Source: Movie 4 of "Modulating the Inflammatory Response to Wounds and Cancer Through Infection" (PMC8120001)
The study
The authors film neutrophils and macrophages in living, anaesthetised zebrafish larvae, with and without bacterial infection, and use automated outlining and tracking to measure how these cells behave in skin, at wounds and near pre-neoplastic cells.

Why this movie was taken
It covers otherwise healthy skin, with no wound and no pre-neoplastic cells. Tg(lyz:DsRed;mpeg1:nls-Clover) larvae were injected under the skin, in the somite above the cloaca, at 3 days post-fertilisation and filmed 2 days later. Left column: control medium; right column: E. coli (about 1,500-1,600 colony forming units). Top row: confocal image over a grey transmitted-light view, neutrophils magenta (cytoplasm), macrophages green (nuclei). Middle row: software outlines of neutrophils (magenta). Bottom row: outlines of macrophage nuclei (green). Multicoloured lines in the lower rows are cell tracks. Frames are 2 min apart; the printed clock runs 0-90 min and is filming time, not time since injection. Scale not given.

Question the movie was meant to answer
Does a local E. coli injection affect the number and movement of neutrophils and macrophages in otherwise healthy skin, and if so how?

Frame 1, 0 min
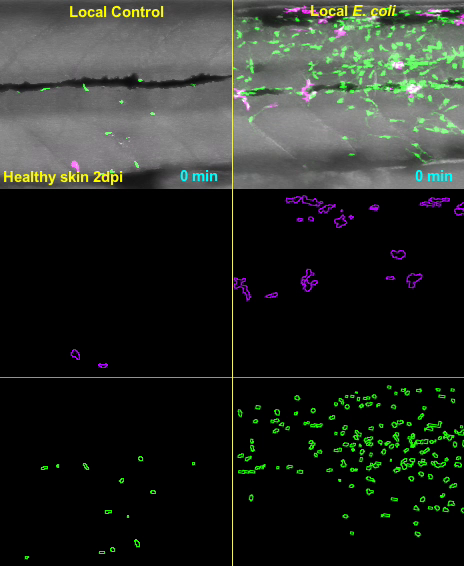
Two phagocyte populations patrol the skin and underlying muscle of the larval flank. Neutrophils, marked by lyz:DsRed in their cytoplasm, are usually fast, short-lived first responders. Macrophages, marked by nuclear mpeg1:Clover, generally arrive later and stay longer, engulfing microbes and dying cells. At five days old, the larva relies on such innate cells because adaptive immunity is immature. In undisturbed skin they are normally sparse; bacterial products and host cytokines can draw them in and stimulate the production of more. The control medium injection accounts for needle injury, so the comparison tests what live E. coli add, first in cell number and then in movement.

Two days after injection, the control flank is close to resting, with about a dozen macrophage nuclei and two neutrophils. The E. coli flank holds well over a hundred macrophage nuclei, densest between the dorsal and midline pigment stripes, and about sixteen neutrophil outlines, some probably clumps or fragments of cells. This macrophage-dominated infiltrate fits a late, perhaps clearing, response: after E. coli injection into larval muscle, neutrophils begin to decline within a day while macrophages remain for days (PMC4073276). The bacteria are unlabelled here, so their persistence is unknown. Where the two markers overlap, macrophages may be contacting or engulfing neutrophils, lying above them, or expressing lyz themselves, as some macrophages do (PMC1877083). Movement cannot yet be judged.

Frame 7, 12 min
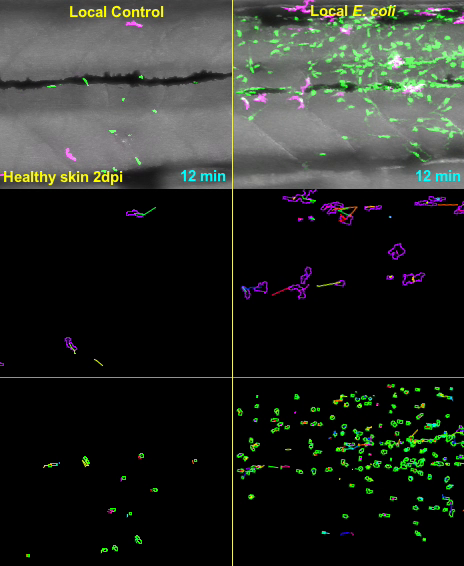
The neutrophils are actively crawling on both flanks, while most macrophages hold their places. In the control, one ventral neutrophil stretches and creeps dorsally, its neighbour slips out of view by 6 min, another appears dorsally at 8 min and moves along the flank, and a further one edges in at the ventral margin by 12 min. This turnover looks like passing patrol rather than retention at a target.

On the E. coli flank, an elongated neutrophil runs just ventral to the midline into a cluster within about 4 min; from 8 min a neutrophil emerges on the far side and moves off, though whether it is the same cell is unclear. Other clusters, especially those overlapping macrophages, reshape but stay put, probably held by local chemoattractants, adhesion or bacterial debris. Actin-driven protrusion could explain both behaviours.

Most macrophage nuclei barely shift, but one ventral cell on the E. coli flank glides along the flank, and on others Clover leaks into thin arms that may be sampling the tissue. Some long, straight tracks in crowded areas may be identity swaps, so speeds cannot yet be compared.

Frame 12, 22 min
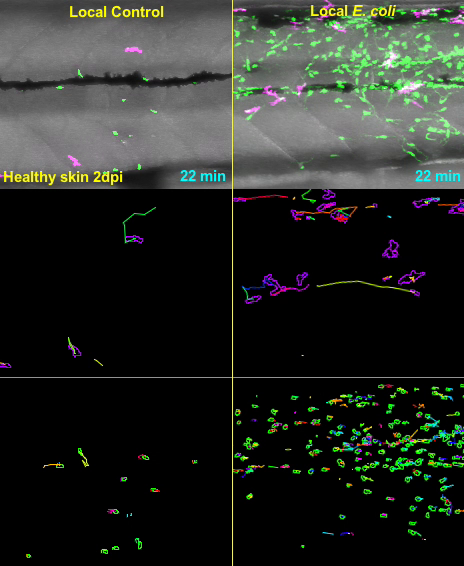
Neutrophils explore both flanks, but with different outcomes. In the control, the dorsal neutrophil turns ventrally, then swings lengthwise along the flank by 20 min, while the ventral one stops creeping dorsally and heads back from about 18 min. These turns suggest each cell keeps rebuilding its actin-rich front in a new direction, probably with no strong stable gradient to follow.

On the E. coli flank, the neutrophil that emerged earlier runs along the midline at up to a third of a somite length per two minutes, slows near the macrophage-rich neutrophil cluster at 18-20 min, then passes ventral to it. The cluster therefore does not trap every passing cell; this one may be less responsive, or at another depth. Farther along the midline, one neutrophil peels away from its neighbour while another advances from the opposite side, and they touch by 22 min, perhaps by mutual attraction, though chance crossing is possible. Another leaves along the dorsal edge.

Macrophage nuclei mostly hold position, but two control macrophages truly crawl: one glides along the midline stripe by more than its own nuclear length, and an elongated one squeezes dorsally across the stripe between about 12 and 22 min. Resting macrophages are therefore not all fixed.

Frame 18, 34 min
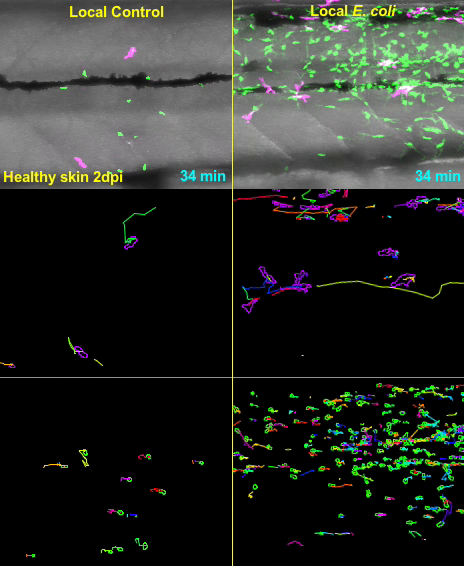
On the E. coli flank, neutrophils meet and part within minutes. The contact made at 22 min breaks by about 26 min: the cell on the midline stripe stays there and reshapes, while its partner overlaps a third neutrophil lying more ventrally as one stretched mass until about 28 min. This mass resolves into two cells, though which is which cannot be told. One crawls along the midline to the neutrophil sitting farther along, joining it by 32-34 min; the other heads ventrally, crosses a macrophage nucleus at 30-32 min and is largely past it by 34 min. That overlap was therefore passing contact or different depth, not engulfment, and neither meeting shows a lasting swarm-like hold. The earlier midline runner turns dorsally near 26-28 min and leaves view by 32-34 min, while the two macrophage-rich clusters reshape in place.

In the control, the dorsal neutrophil stops travelling and swings its long axis dorsoventrally, probably pausing to repolarise; its ventral neighbour barely advances. The two control macrophages that had been crawling also settle: both now shift only with the pigment stripe, so this movement is whole-tissue drift and their earlier travel was a brief excursion.

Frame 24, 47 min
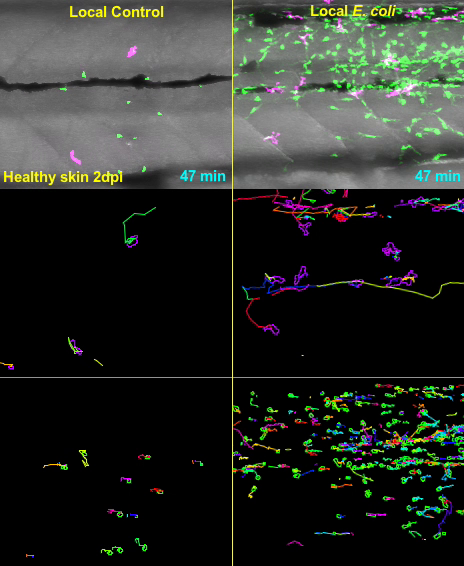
On the E. coli flank, neutrophils switch between running and stopping within minutes. The midline contact made by 34 min breaks by 38 min: one cell stays and shortens, while its partner carries on past it along the midline in the direction it was already travelling. It slows from 43 min, extends ventrally at 45 min, then contracts by 47 min short of the macrophage-rich cluster. The ventral-going cell stretches, curves lengthwise by 41 min, then slows beside an oblique somite boundary and grows short, branched protrusions. These cells have probably lost a single dominant actin-rich front and are probing for direction, though tissue barriers or local adhesion could also stop them. Another neutrophil emerges ventrally from the dorsal edge at 45-47 min, so traffic through the infiltrate continues.

In the control, the dorsal neutrophil stays paused while the ventral one elongates and creeps dorsally again, fitting undirected searching. Most macrophages hold position, with thin arms that may sample locally. One ventral macrophage on the E. coli flank is an exception, sliding about half a somite along the flank between 38 and 45 min and heading back by 47 min; active crawling and passive carriage by movements of the underlying gut cannot be separated.

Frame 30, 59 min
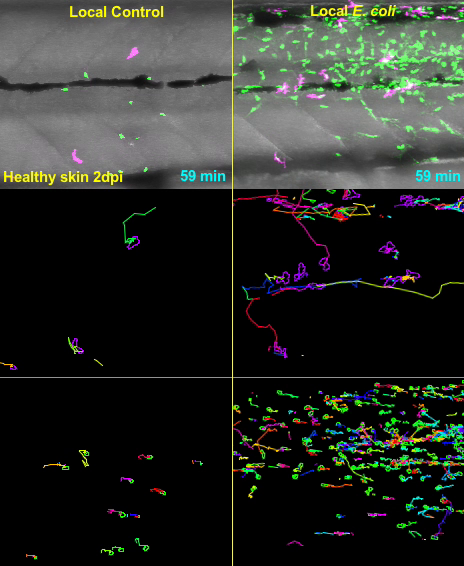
On the E. coli flank, neutrophils keep travelling through a nearly stationary macrophage field, and several now gather loosely around the midline. The newcomer from the dorsal edge crosses the macrophage-dense zone diagonally until about 53 min, turns ventrally, then slows by 57-59 min just short of the midline. The midline runner, after briefly extending at 49 min, reverses and crawls back toward two neutrophils that reshape in place. In other zebrafish tissues, neutrophils attract one another with leukotriene B4; a similar short-range cue is possible here, but bacterial debris, preferred tissue paths or chance could also explain the convergence.

The neutrophil beside the oblique somite boundary resumes creeping ventrally, repeatedly forking and withdrawing protrusions, so its earlier stop was a pause rather than an arrest. Branching probably reflects competing actin-rich fronts, which would slow net progress.

Control neutrophils change shape but hardly travel, and their macrophages stay put. Pausing is therefore not specific to infection.

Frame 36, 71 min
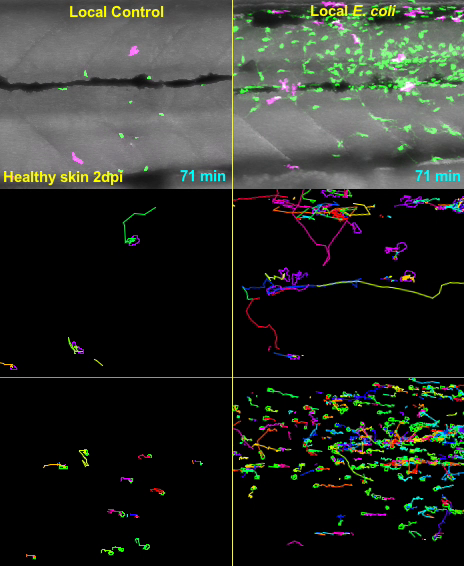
On the E. coli flank, the loose midline gathering does not hold its visitors. The dorsal newcomer, closest to the midline at 57-59 min, is already retreating by 61 min, runs obliquely back to the dorsal band by 69 min, then turns ventrally again. The midline runner slides just ventral to the two reshaping neutrophils, briefly overlapping them, and passes on. This weakens my suggestion of neutrophil-to-neutrophil attraction: any such cue is probably weak or brief, or these cells have become insensitive to it. The macrophage-rich midline cluster, stretched at 59 min, is compact by 69-71 min, as its arm retracts or a neighbour moves in.

The forking ventral neutrophil moves ventrally and fades from view by 65 min; one reappears nearby at 69 min, probably the same cell after a change of depth.

Macrophages mostly stay put, though one ventral cell beside a somite boundary spreads into a branched shape from about 65 min and shifts ventrally by about one nuclear length, so it may be starting to crawl as well as sampling in place. Control neutrophils remain nearly stationary.

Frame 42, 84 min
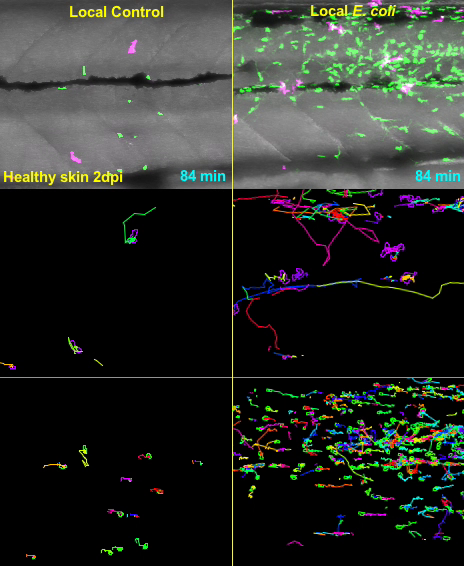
Neutrophils on the E. coli flank are still being turned over rather than collected. The dorsal newcomer runs obliquely toward the neutrophil cluster lying among the dorsal macrophages, stops just short of it at about 77 min, then reverses and is back at the dorsal band by about 84 min. This second reversal further weakens the idea of a strong attractant at the clusters; the cell has probably rebuilt its actin-rich front at its former rear, though tissue barriers could also turn it. The midline runner stretches, crawls away from the two reshaping neutrophils and passes a macrophage without stopping, reaching the edge of view by 84 min. The cluster neutrophils spread and reshape but stay, so roaming and retained behaviours persist side by side.

The branched ventral macrophage narrows, then reaches and curves ventrally by 82-84 min while its labelled body follows by nearly two nuclear lengths. It is therefore crawling, slowly, past the oblique somite boundary rather than only remodelling its arms. In the control, the dorsal neutrophil stretches at both ends, extends a process ventrally by 82 min and a dorsal one by 84 min, with little net movement, as if two fronts compete; the macrophages hold position.

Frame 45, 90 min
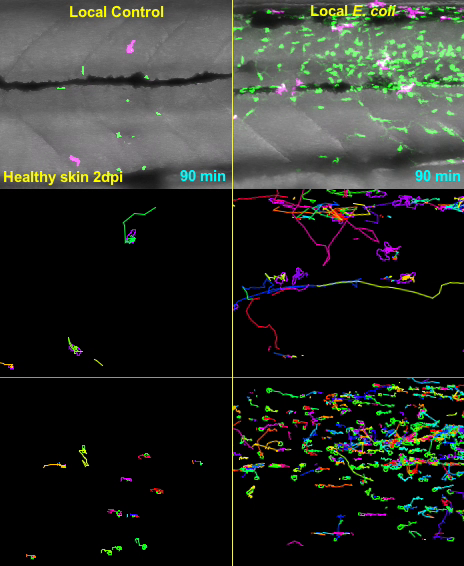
The neutrophils end the movie still split between leaving and staying. On the E. coli flank, the midline runner slips almost entirely out of view by 90 min, and the small ventral neutrophil is gone by 86 min, having moved away or changed depth. The neutrophil cluster among the dorsal macrophages draws itself out dorsoventrally by 88-90 min, while the midline cluster and the two neighbouring neutrophils reshape in place. Such protrusion without travel suggests live, probing cells held locally, probably by adhesion or debris. The curved ventral macrophage shortens, stretches obliquely and becomes compact and branched again while still creeping ventrally; it has covered about a third of a somite since 63 min, far more slowly than a running neutrophil.

Control neutrophils only change shape. Over 90 min, the clearest effect of E. coli is therefore on number: the macrophage infiltrate persists without obvious decline and neutrophils remain more numerous, although the area they cover ends about 15% below its starting value, probably as cells leave view. Neutrophils make longer runs here, but the dorsal control cell stepped nearly as fast early on and pausing occurs on both flanks. With so few control cells and likely tracking swaps, one pair of larvae cannot establish a change in speed.

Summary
Neutrophils and macrophages are innate phagocytes that defend larval skin: neutrophils crawl rapidly by rebuilding an actin-rich front, while macrophages usually stay longer and clear microbes and debris. At 0 min, two days after injection, the control flank has about a dozen macrophage nuclei and two neutrophils (three from about 12 min). The E. coli flank holds well over a hundred nuclei, densest from the dorsal band to the midline, with about sixteen neutrophil outlines. This imbalance persists to 90 min.

Most macrophages barely travel on either flank, with exceptions: two control cells crawl along or across the midline stripe before 22 min, and on the E. coli flank one ventral cell shuttles along the flank and another creeps a third of a somite ventrally from about 63 min. E. coli-flank neutrophils divide into two behaviours. Some roam, meet and separate (22-38 min), reverse (59-84 min) or leave view (by 90 min); others reshape in place within clusters. Control neutrophils turn early, then mostly pause after about 24 min. Recruitment had therefore largely happened before filming, leaving a sustained macrophage infiltrate crossed by moving neutrophils.

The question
The movie answers partly. For number, the difference is clear: E. coli-injected skin contains roughly ten times more macrophages and several times more neutrophils than the control, at 0 min and still at 90 min. Because the control was also injected, needle injury alone is an unlikely cause, but one larva per condition cannot exclude individual variation. In the study's local-injection movie of skin with pre-neoplastic cells, the difference has the same direction but is smaller, about twenty against ten macrophage outlines.

For movement, the answer is suggestive only. Some E. coli-flank neutrophils make longer runs (tracks at 22, 47 and 71 min), at up to a third of a somite per two minutes, while others stay put; one control cell is nearly as fast early on, and control cells also pause. After correction for tissue drift, macrophages are similarly slow on both flanks: over about 22 min, only about one in twenty tracked displacements exceeds a nuclear length on either side. Few control cells and probable track swaps among crowded nuclei prevent a reliable speed comparison.

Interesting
First, neutrophils repeatedly run along or just ventral to the midline, in both directions (tracks at 22-90 min). The horizontal myoseptum may guide them mechanically or through adhesion. A neutrophil in the study's systemic control larva also runs along the midline stripe, so the route is not specific to infection. Confidence is moderate for the shared route, low for the cause; labelling matrix and imaging in depth, then disrupting the septum, would test it.

Second, neutrophil clusters overlapping macrophages persist throughout, while another neutrophil passes one at about 20 min and a second turns back near one at 77 min. Local adhesion or debris may hold some cells, with others insensitive to the cue; some overlap could also be macrophages that express lyz (PMC1877083). The clusters' persistence is fairly certain, its mechanism is not. Fluorescent E. coli, a membrane macrophage marker and leukotriene B4 inhibition would separate debris, engulfment and neutrophil signalling.

Third, macrophages remain dense two days after injection, spanning several somites but sparse ventrally. After E. coli injection into larval muscle, macrophages likewise stay for days while neutrophils decline from about 24 hours (PMC4073276). Bacteria, dying cells or lingering cytokines could sustain their number, but because control macrophages are equally sedentary, their stillness needs no special retention signal. Confidence in the pattern is high, in the cause low. Heat-killed bacteria, bacterial counts, cytokine reporters and longer filming would test it.

